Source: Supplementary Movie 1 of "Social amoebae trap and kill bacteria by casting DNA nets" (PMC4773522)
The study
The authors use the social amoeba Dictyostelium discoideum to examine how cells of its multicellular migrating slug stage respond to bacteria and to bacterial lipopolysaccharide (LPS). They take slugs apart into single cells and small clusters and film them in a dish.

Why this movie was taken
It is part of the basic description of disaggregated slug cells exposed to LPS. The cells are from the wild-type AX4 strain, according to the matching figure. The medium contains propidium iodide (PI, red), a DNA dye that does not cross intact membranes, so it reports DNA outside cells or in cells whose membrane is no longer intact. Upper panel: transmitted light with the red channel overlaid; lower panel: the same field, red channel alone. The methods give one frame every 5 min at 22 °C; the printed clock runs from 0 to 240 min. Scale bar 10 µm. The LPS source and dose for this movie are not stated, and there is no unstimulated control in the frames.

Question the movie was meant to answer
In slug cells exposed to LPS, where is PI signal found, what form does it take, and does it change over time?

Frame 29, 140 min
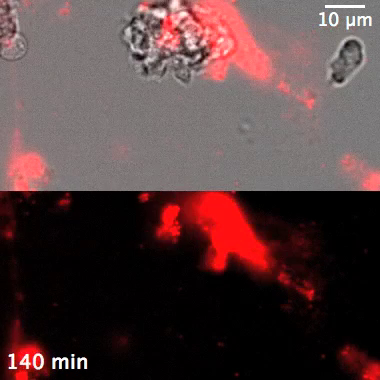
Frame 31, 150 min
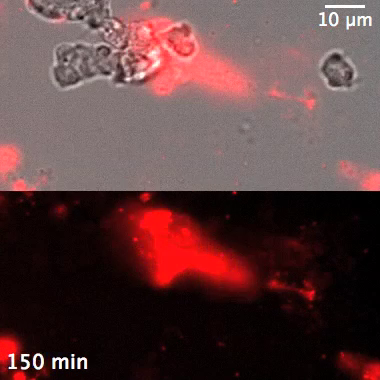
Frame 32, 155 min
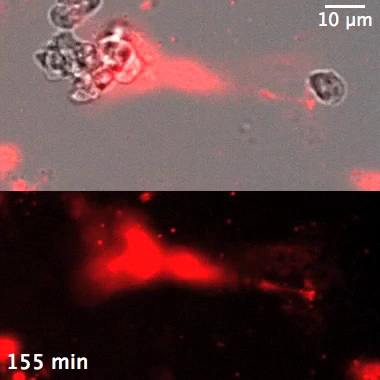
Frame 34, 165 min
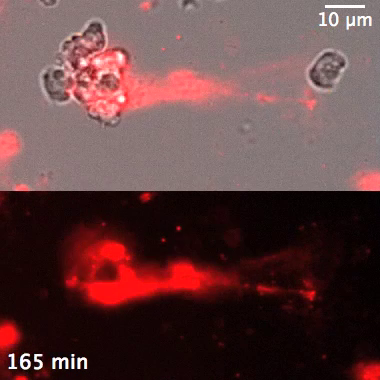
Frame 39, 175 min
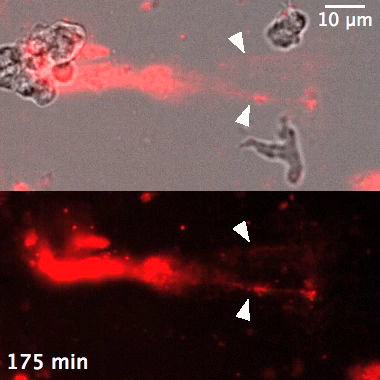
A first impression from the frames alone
A living aggregate stretches an anchored DNA-containing body, then gathers it back. Seen: one end stays fixed while the cells withdraw. The saturated body lengthens to about 34 µm by 175-180 min, then shortens to about 27 µm and thickens at 185 min, with a trailing thread. Inference: the material is a cohesive viscoelastic gel that bears load and couples cells to the dish, not a passive cloud. Known: extracellular DNA can be sticky and viscous, but whether cellulose sheath or adhesion proteins carry the load here is unknown. Such a gel could hold a slug's shed traps and sheath together, a mechanical role beyond killing bacteria.

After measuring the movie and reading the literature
DNA-stained threads tie moving amoebae to the dish
In one film, red-stained, DNA-containing material stuck to the dish is drawn out as a clump of slime-mould cells moves away, and an earlier thread swings with the moving material, but springing back and a DNA-based load-bearing gel are not shown.

What could not be tested comes first: there is no unstimulated film, no depth, no enzyme treatment of this body, and no visible release of the tether. Elasticity, and DNA as the load-bearing part, are therefore inference.

Slug cells exposed to LPS carry bright PI-positive material. In 1 of 1 body measured, that material is drawn out from a patch fixed to the dish. Its span grows from 17.6 to 36.6 um between 130 and 175 min at red>=180, while the patch moves no more than stage drift. A bright node on the trailing thread moves from 6.6 to 15.9 um from the patch by 180 min. Several measurements are less tidy. The saturated core does not grow steadily, the projected area rises then falls, and the thread stretches in bursts, at 145-155 and 175-180 min, the second while a single cell lies on it.

The 'gathering back' fails. The dip at 185 min is real, but the span is back by 190 min, drops this large occur in 4 of 31 clear steps, and only the end under the cells changes. The body does not thicken. A thread node slips back 1.8 um, but the cell has left the thread by then and no break is seen.

The best support for mechanical coupling is a thread the first reader did not use. From 70 to 115 min a thread fixed near the bottom right corner swings about its foot, and its angle follows the bearing of the red body, through a reversal (r=0.89, 10 frames, 1 thread). A passive trail should not do that. The same test on the later thread failed for lack of contrast (3 of 21 frames).

Other films add little. Movie 2 shows one bead mass lengthening and splitting as a clump leaves, but it was hidden just before and one piece partly rounds up. Movie 3 shows one streak left behind.

The paper pictures these threads in Fig. 1c and bead deposits on tracks in Fig. 2a and Supplementary Fig. 1, without describing anchoring, lengthening or swinging. Mechanical activity of extracellular DNA is known for neutrophil traps and bacterial biofilms. What remains new is small: in one film, dish-anchored PI-positive threads appear to be under tension from moving cell-borne material. I give the coupling explanation about 70%, and the broader reading 0.35. 3D filming at unsaturated exposure, with DNase or cellulase added during towing, would decide.

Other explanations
1) Anchored elastic tether that recoils at 185 min: about 10%. For: the node slips back 7 px (1.8 um), fitted factor 0.92. Against: later factors wander 0.88-1.04 with no trend; the body's thread-side end is still; the thread or its neighbour still joins body to anchor above background at 185 (level 32, background 20) and weakly at 190 (26 against 17), so no release is seen; a single cell on the thread at 180 min has gone by 185.
2) Passive trail laid down without tension: about 10%. For: pieces in Movie 2 stay put once dropped; stretch near 1.0 at 155-175 min. Against: moving nodes, swinging corner thread.
3) Tilt, focus or saturation: about 10% for the lengthening; the likeliest cause of the 185-min dip. For: saturated core, area rises then falls, display background drifts 0-30. Against: trailing end and nodes separate from a fixed point in the plane.
4) Contents of dead cells, or sheath and slime with DNA stuck to it, rather than traps: not exclusive of the main explanation and not excluded. A bright PI mass is there from 0 min.

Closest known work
Nearest: PMC4773522 (opened), the source. Same: the threads are pictured, deposits on tracks reported. New here: only that one body lengthens from a fixed patch and one thread swings with the moving material.
PMC9800590 (opened at keywords): neutrophil traps raise fluid viscosity with shear-thinning. Same: trap material is mechanically active. Differs: flow, human cells, no towing.
PMC10682433 (opened at keywords): extracellular DNA with RNA makes bacterial biofilm viscoelastic; nuclease removes it. Differs: bacteria, bulk material.
PMC4937021 (opened): authors' perspective; shed S cells; no mechanics.
PMC7943724 (opened at keywords): review; no mechanics in passages returned.
PMC4389265 (abstract only): liver neutrophil traps anchored to vessel wall by von Willebrand factor.
PMC12887596 (abstract only): Dictyostelium retraction fibres and migrasomes, a possible other source of thin threads.

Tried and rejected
Drift as cause: rejected. Repeated frames: found and removed. Recoil of the body at 185 min: rejected; similar drops are common and the wrong end moves. Thickening: not found. Release of the tether: not seen. Angle test on the main thread: failed, 3 of 21 frames usable. Intermittent rather than steady thread stretch counts against a simple tow. Movie 2 as proof of plastic stretching: withdrawn; the mass is hidden in the clump at frame 24 and comes into sharper view at frames 25-27 (edge gradient 19 > 23 > 28), and the right piece partly rounds up (major axis 34 > 28 px), which goes against 'keeps its shape'. First stretch script crashed, replaced by a check. Total red intensity not used because of saturation.

